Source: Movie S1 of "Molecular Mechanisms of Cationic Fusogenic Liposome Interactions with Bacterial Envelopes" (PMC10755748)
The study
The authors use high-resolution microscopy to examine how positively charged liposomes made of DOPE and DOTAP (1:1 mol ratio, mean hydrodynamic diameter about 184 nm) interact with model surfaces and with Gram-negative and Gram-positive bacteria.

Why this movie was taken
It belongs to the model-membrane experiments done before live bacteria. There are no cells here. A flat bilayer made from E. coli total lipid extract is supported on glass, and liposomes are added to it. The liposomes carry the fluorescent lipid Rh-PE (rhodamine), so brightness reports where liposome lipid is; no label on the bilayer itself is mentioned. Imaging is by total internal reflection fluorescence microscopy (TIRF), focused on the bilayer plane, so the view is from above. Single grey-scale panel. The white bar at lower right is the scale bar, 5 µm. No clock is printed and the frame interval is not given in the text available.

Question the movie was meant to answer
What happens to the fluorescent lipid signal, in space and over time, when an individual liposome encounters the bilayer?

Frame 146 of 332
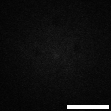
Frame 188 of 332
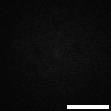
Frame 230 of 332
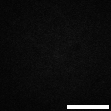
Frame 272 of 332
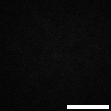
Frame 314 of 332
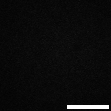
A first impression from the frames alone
The last trace may be an uncollapsed liposome whose membrane has equilibrated with the bilayer, not a trapped pool. Seen (notes' measurements): the peak stood about 60% above the dye 1 µm away at frame 146, about 50% at 188 and 40% at 230. It then nearly stopped converging: about 40% at 272, 35-40% at 314 and a third or more at 332. A trapped pool has no reason to fall in proportion to the sheet, and a draining pool should keep converging. A near-constant ratio is what extra membrane connected to the sheet would give, because it would hold the same dye density. Rough estimate: a 184 nm sphere has about 0.1 µm² of membrane. Blurred over a diffraction-limited spot and weighted for TIRF decay (assumed depth about 100 nm), it would add roughly 20-50% to local sheet brightness, which is the observed range. Inference: the liposome may have exchanged its lipid through a neck but kept its shape. Equal bleaching of a trapped remnant and sheet, or a local bright spot in illumination, could mimic this.

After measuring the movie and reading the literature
Faint liposome remnant: shape not settled
In one recorded event, a liposome spreads its dye into a flat bacterial-lipid membrane and leaves a faint spot at a roughly constant fraction of the surrounding glow, but the movie cannot tell a slowly leaking leftover from extra membrane sharing its lipid with the sheet.

A dye-labelled liposome lands on an E. coli lipid bilayer and its lipid spreads over more than 10 µm. What is the faint spot left behind? This is one event, and the tests that would decide it (bleaching the spot, a contents dye, polarised light, AFM) cannot be run here.

The observation holds. The site stood 61% above the sheet 1 µm away around frames 126-146, 44% at 210-230 and 36-46% thereafter. Spot over local sheet falls until about frame 189 and then stays near 0.55-0.65, with slope -0.002±0.010 per second. It stands out from static sheet texture and the field does not drift. One grey level of baseline moves it between about 0.51 and 0.76.

The reader's argument is half right. A permanently trapped pool fits the late frames poorly (chi2 56, or 27 with bleaching, n=12), although over frames 80-332 a fixed pool plus one exponential describes the spot trace acceptably. But a draining pool need not keep converging: if it drains at about the rate the sheet thins, the ratio is flat. A single exponential of 0.14±0.02 per second fits the late spot with chi2 4.8, a fixed multiple of the sheet with 10.2; both are acceptable.

Modelling whole profiles from frame 41 favours a slow pool, about a tenth of the dye emptying in about 5 s (263), over a trapped pool (385) or equilibrated membrane (497). Forcing equilibrated membrane in beside the slow pool worsens the fit under every baseline and error floor tried. This preference does not survive dropping early frames: from frame 75, 0.1 µm² of equilibrated membrane fits slightly better, and from frame 147 nothing is separated. I therefore give slow drainage about 40% and equilibrated membrane about 35%.

Size speaks against the reader's specific picture. The spot is about 0.2 µm in sigma, so a 184 nm sphere would add 15-18%, not about 60%; a 0.5-0.7 µm sphere would be needed, beyond the measured size range, whereas flat patches of the needed area do occur on mica. A stacked patch or a pre-existing feature is possible; one similar spot has no recorded landing.

The paper plots only peak decay and plateau, reading low values as full fusion, and on glass shows a persistent centre. Emptying through a neck with the shape kept is already argued in PMC8631473. What is new is one spot-to-sheet ratio, seen; its cause is untested.

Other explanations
1. Extra membrane equilibrated with the sheet (uncollapsed liposome, stacked patch or tubule): about 35%. For: flat ratio; late-only profile fits allow or slightly prefer 0.1 µm². Against: full-movie fits. Size: spot sigma is about 0.2 µm and the excess equals 0.14-0.24 µm² of sheet. A 184 nm sphere would give 0.04-0.05 µm²; 0.5-0.7 µm is needed if all the excess is one sphere, while the paper's size curve ends near 450 nm (Fig 2a). If a slow pool supplies part, 0.1 µm² needs about 0.3-0.4 µm. A stacked flat patch fits easily: patches on mica reach 0.4 µm² (Fig 2e). So an intact 184 nm sphere is the weakest version.
2. Pre-existing membrane feature at the site: about 15%. For: static sheet texture (block correlations 0.83-0.92), a similar spot at (54,8), late centre about 1 px from the early one. Against: by far the strongest feature nearby.
3. Permanently trapped pool: about 8%. Against: after frame 188 chi2 56 for constant, 27 for bleaching at 4.7%/s (n=12); bleaching is negligible on glass over 6 s. For: over frames 80-332 a fixed pool plus one exponential fits the spot trace (15.9, n=21) better than a fixed multiple of the sheet plus one exponential (28.6), and in the profile fits it beats equilibrated membrane alone (385 against 497).
4. Illumination hot spot or display artefact: below 2%; not separable from static texture, but implausible exactly at the landing site.

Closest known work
PMC8631473 (opened in part), nearest: TIRF of vesicles fusing with a supported bilayer; argues that label release more likely reflects diffusion from a vesicle keeping an omega shape, and models pore-limited (exponential) and diffusion-limited (1/t) release. Same: lipid can empty through a neck without collapse. Differs: SNARE vesicles, PEG-cushioned bilayer; passages read do not describe a lasting spot at a constant ratio. What is left as new: that ratio in one protein-free cationic liposome event, cause unsettled.
PMC6776645 (opened in part): cubosomes, including DOTAP ones, on supported bilayers; complete fusion rather than point-source release.
PMC5352703 (opened in part): review, fast dye reorientation on transfer to the planar membrane.
PMC10755748: source paper.

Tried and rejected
Rejected: noise, drift, repeated frames, late saturation. Baseline error changes level and tilt, not the spot's existence.
Not decisive: power-law spot decay t^-1.6 (chi2 21.2, n=21); two exponentials on the spot trace, slow time 17±15 s; late-only profile fits. My first draft claimed slow drainage was preferred by the whole fit; a check shows this rests on early frames, so I lowered it.
Control sites: 337 other positions, amplitude mean 0.04, sd 0.17, maximum 0.36, inflated by holes, against 0.46-0.61 at the landing site after frame 230.
Failed: particle size from initial brightness, spoiled by saturation. Other movies could not test it.

